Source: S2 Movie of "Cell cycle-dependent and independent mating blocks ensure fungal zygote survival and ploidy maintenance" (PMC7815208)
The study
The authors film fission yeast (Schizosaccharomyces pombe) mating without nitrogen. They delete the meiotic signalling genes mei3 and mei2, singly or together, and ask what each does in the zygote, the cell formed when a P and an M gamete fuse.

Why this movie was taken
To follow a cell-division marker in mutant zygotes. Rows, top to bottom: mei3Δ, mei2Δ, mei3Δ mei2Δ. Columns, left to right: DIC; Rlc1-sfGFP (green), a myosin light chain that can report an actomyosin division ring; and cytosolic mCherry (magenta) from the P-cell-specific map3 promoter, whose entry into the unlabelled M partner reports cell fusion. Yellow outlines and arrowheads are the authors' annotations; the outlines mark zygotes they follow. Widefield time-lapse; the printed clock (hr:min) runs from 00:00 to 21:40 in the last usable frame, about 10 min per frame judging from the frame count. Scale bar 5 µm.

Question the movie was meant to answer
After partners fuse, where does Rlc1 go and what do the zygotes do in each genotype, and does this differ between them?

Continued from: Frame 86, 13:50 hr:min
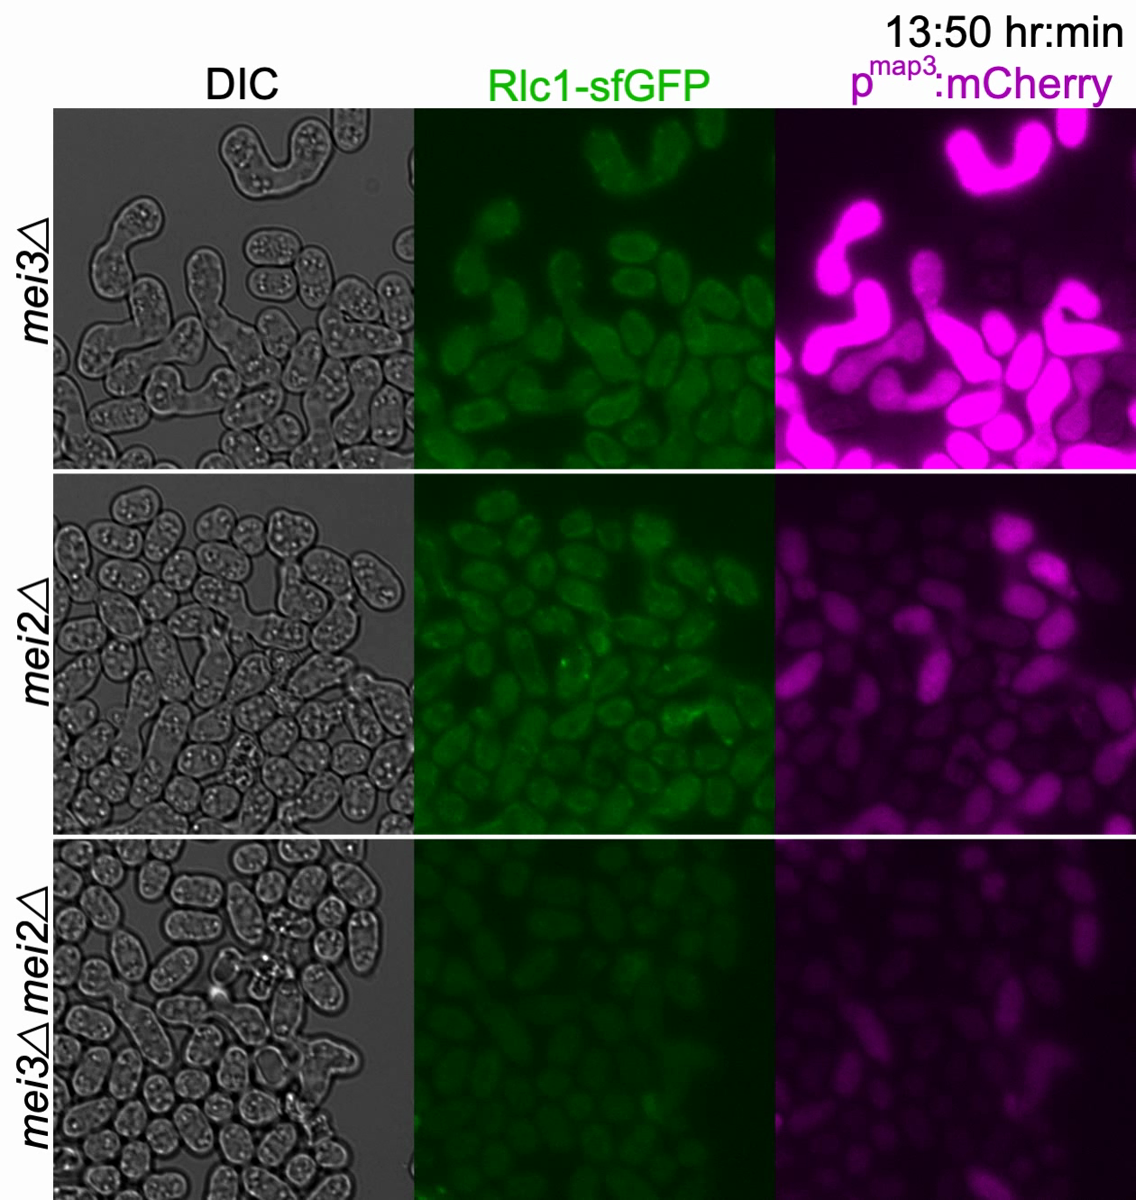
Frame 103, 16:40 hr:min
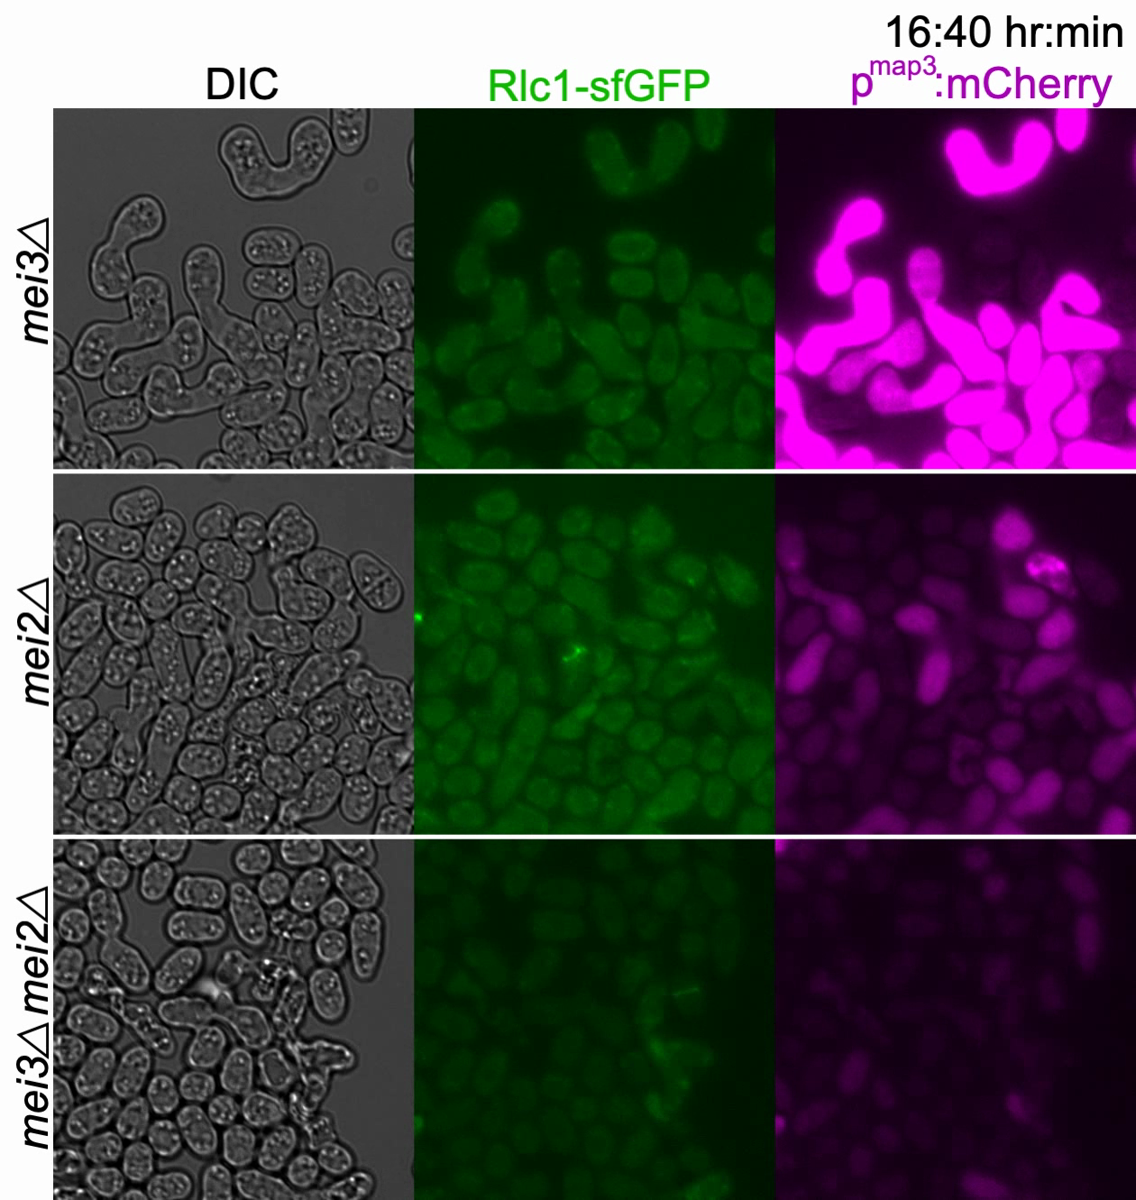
In mei2Δ, another zygote enters division while earlier ones have separated. A bent, mCherry-rich zygote amid the crowd shows scattered Rlc1 dots in one lobe up to 15:10, which give way to a bar at its junction by 15:30, a sequence like ring assembly from cortical nodes. The upper zygote's daughters have parted, and the upper daughter grows a small peak by about 15:00, perhaps a new mating projection. In the neighbouring zygote only the brighter half develops dark holes, probably enlarged vacuoles, so its halves now behave as separate cells.

A marker-poor, apparently unmated cell at the edge gives a clear reference: paired Rlc1 spots at 15:20 become a bar at 15:40, and a septum crosses the cell by 16:00. Some starved cells still divide this late; lysed neighbours may release nutrients.

The mei3Δ zygotes remain ringless, the oldest about 15 hours after fusion. In the double mutant, one elongated zygote collapses by 14:30. The zygote that took up a second P cell's mCherry, and that P cell, collapse together at 16:30 to 16:40, suggesting they die as one fused cell. An unmated-looking cell there forms an Rlc1 bar at 16:40, so the division machinery still works.

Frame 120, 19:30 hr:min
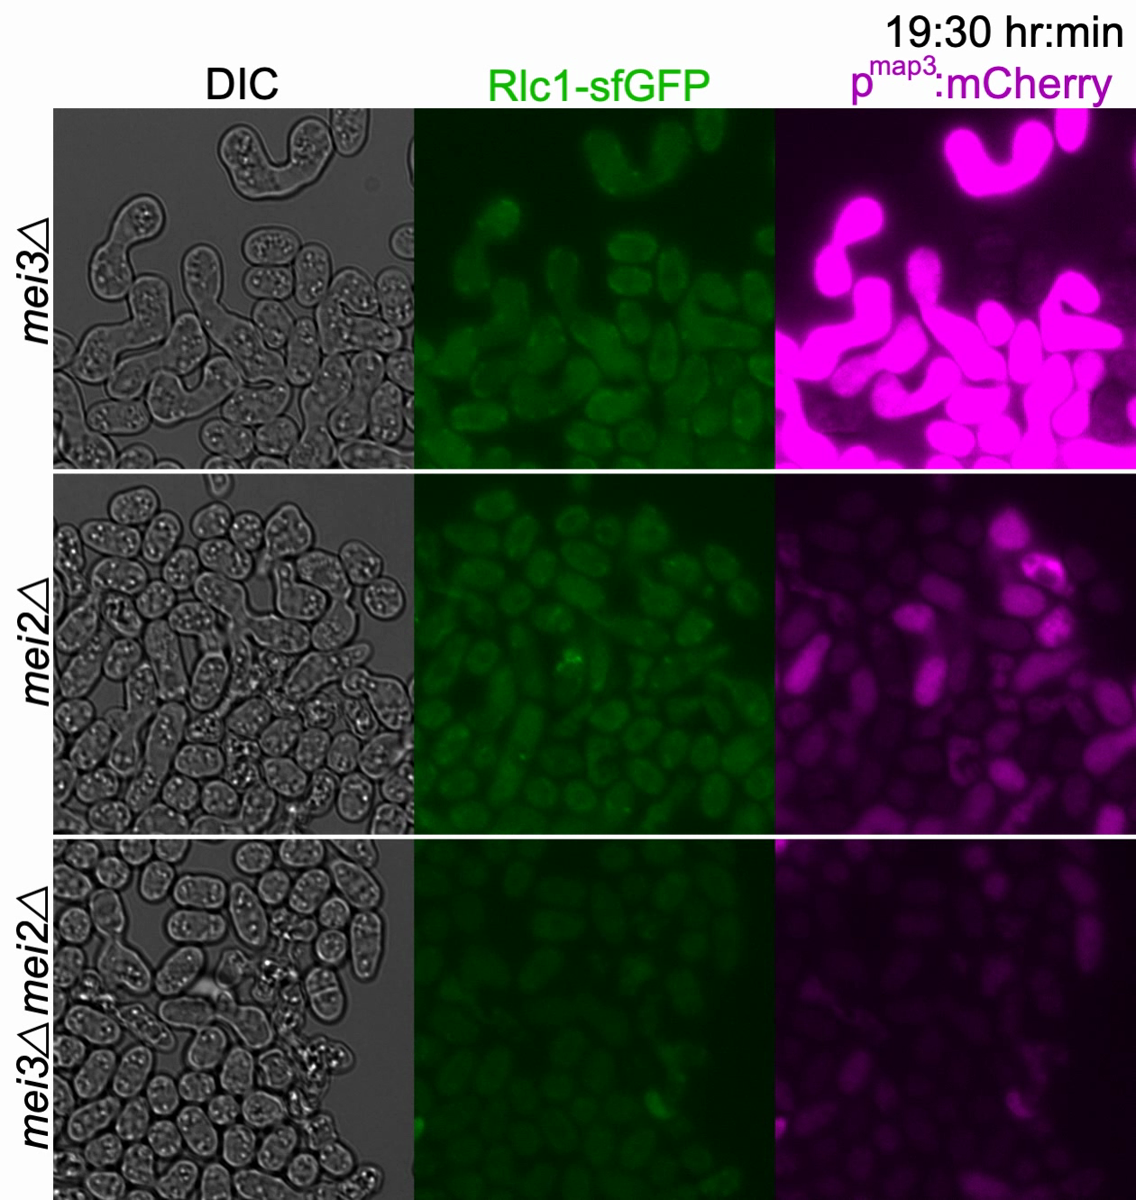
In mei2Δ, the bent zygote amid the crowd divides. Its Rlc1 sharpens to a straight bar by 16:50 to 17:10, then shrinks until about 17:50, while DIC shows a septum forming across the same place, bright by 17:40, with mCherry lobes on either side. Rlc1 and septum coincide, so this is cytokinesis and not glow from dying neighbours, although a weak patch stays at the new wall. The second outlined zygote's upper daughter meanwhile extends a blunt outgrowth from its division end. Such daughters may be resuming mating growth.

Unmated cells again supply clear references. The edge mei2Δ cell has separated into two rounded daughters. The double-mutant cell's bar shrinks by 17:10, then vanishes, and a septum now crosses the cell. Double-mutant zygotes still show no ring.

The mei3Δ zygotes stay intact and undivided, the oldest about 18 hours after fusion, and dimmer ones still brighten, so their arrest looks stable. They are not inert: by 19:30 one has begun to grow a pointed tip, probably a mating projection. Starvation or failed mating is harsher elsewhere: the already divided mei2Δ zygote on the far side turns granular and both halves lose most of their mCherry, probably through lysis.

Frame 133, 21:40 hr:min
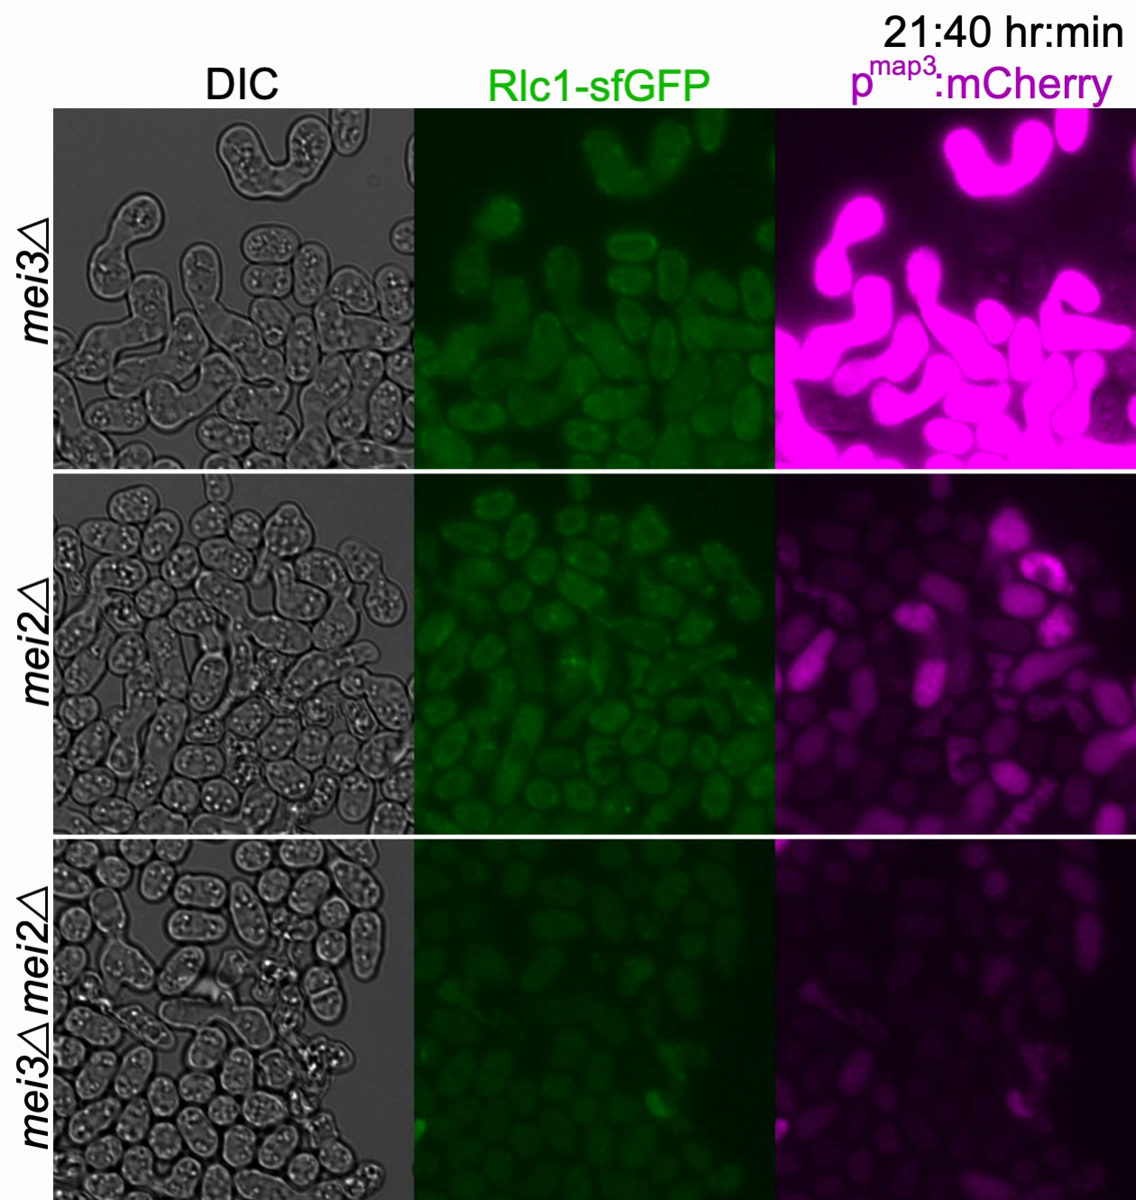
By the end, the three strains have settled into the states they already held. In mei2Δ no further zygote builds a clear ring. The bent zygote in the crowd keeps a distinct septum, and the ragged Rlc1 that persists for two hours lies on that wall, so it is probably leftover myosin at the division site. Its two halves have not visibly separated. The dark holes in one half of the neighbouring zygote have merged into one large one, probably a vacuole enlarged under starvation.

The oldest mei3Δ zygotes remain undivided about 20 hours after fusion, while a dimmer neighbour still brightens and another's pointed tip lengthens, fitting a living arrest that still allows growth. Their faint cortical Rlc1 outlines never become a ring. Double-mutant zygotes also stay ringless, beside the cell that did septate.

Together, the strains suggest Mei3 can release zygotes from G1 arrest without Mei2. The companion pat1Δ movie argues that this also bypasses Pat1, whereas the meiotic route runs from Mei3 through Pat1 to Mei2. The few followable double-mutant zygotes limit the conclusion from this movie, and unlabelled DNA leaves replication and ploidy untested here.

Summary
Under nitrogen starvation, P and M gametes pair and fuse, and the zygote normally switches on Mei3. From other work, Mei3 inhibits Pat1, freeing Mei2 to drive meiosis [PMC5760542]. Fusion needs neither gene: the first mei3Δ zygote mixed its mCherry by 01:30, the outlined mei2Δ zygotes by 03:30 and 06:10, and a double-mutant pair by 03:30.

The zygotes then diverged. In mei2Δ, Rlc1 gathered at the junction of five zygotes, from 08:30 in the earliest to 15:30 in the latest, about six to eight hours after fusion where both times could be read. Four of them clearly partitioned, including both outlined ones: the second had a septum by 11:00 and separated by 11:50, and the upper one's ring closed by 12:50 with its mCherry split by 13:30. The mei3Δ zygotes built no ring, the oldest for about 20 hours, and dimmer ones kept brightening. Double-mutant zygotes also stayed ringless; several grew new projections, one fused with a further P cell, and several collapsed. Unmated cells in all three strains formed rings, showing that the division machinery works.

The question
After fusion, Rlc1 goes to the junction in mei2Δ zygotes, forms a contracting ring and is followed by a septum and usually separation. Zygotes lacking mei3 stay undivided, with diffuse or weakly cortical Rlc1, whether or not Mei2 is present. Compare 10:10–11:50 for the second outlined mei2Δ zygote and 11:00–13:30 for the upper one with mei3Δ at 21:40. The double mutant agrees, but its Rlc1 is dim and few of its zygotes survive to the end. Mei3 therefore promotes return to division independently of Mei2. It probably also acts independently of Pat1, since a companion movie shows pat1Δ mei2Δ zygotes dividing, but not pat1Δ mei2Δ mei3Δ ones. This movie itself cannot show DNA replication, ploidy, Pat1 activity or whether the daughters stay viable.

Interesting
1. The mei3Δ zygotes brighten strongly for hours after mixing, and one grows a pointed tip after about 18:00. They may keep P-type pheromone signalling active, although mCherry stability and maturation, and display saturation, limit this. Confidence is moderate; a short-lived map3 reporter, with and without pheromone receptor activity, would test it.

2. Double-mutant zygotes mate again, and this may kill them. One gained mCherry from a second P cell at 13:20, as that cell dimmed, and both collapsed together by 16:40. Another grew into a third cell and collapsed in all three lobes near 12:20. Refertilisation is well supported for the first and likely for the second; that it causes lysis is a guess from timing, though a companion movie links aberrant fusion attempts to lysis in this genotype. Removing other partners after the first fusion would test it.

3. After dividing, one daughter of each outlined mei2Δ zygote grows a new outgrowth. They may have returned to gamete-like behaviour, but starvation growth or a weak wall at the division scar could look similar. Confidence is low; a polarity marker such as Scd2 and a pheromone-receptor mutant would separate these.

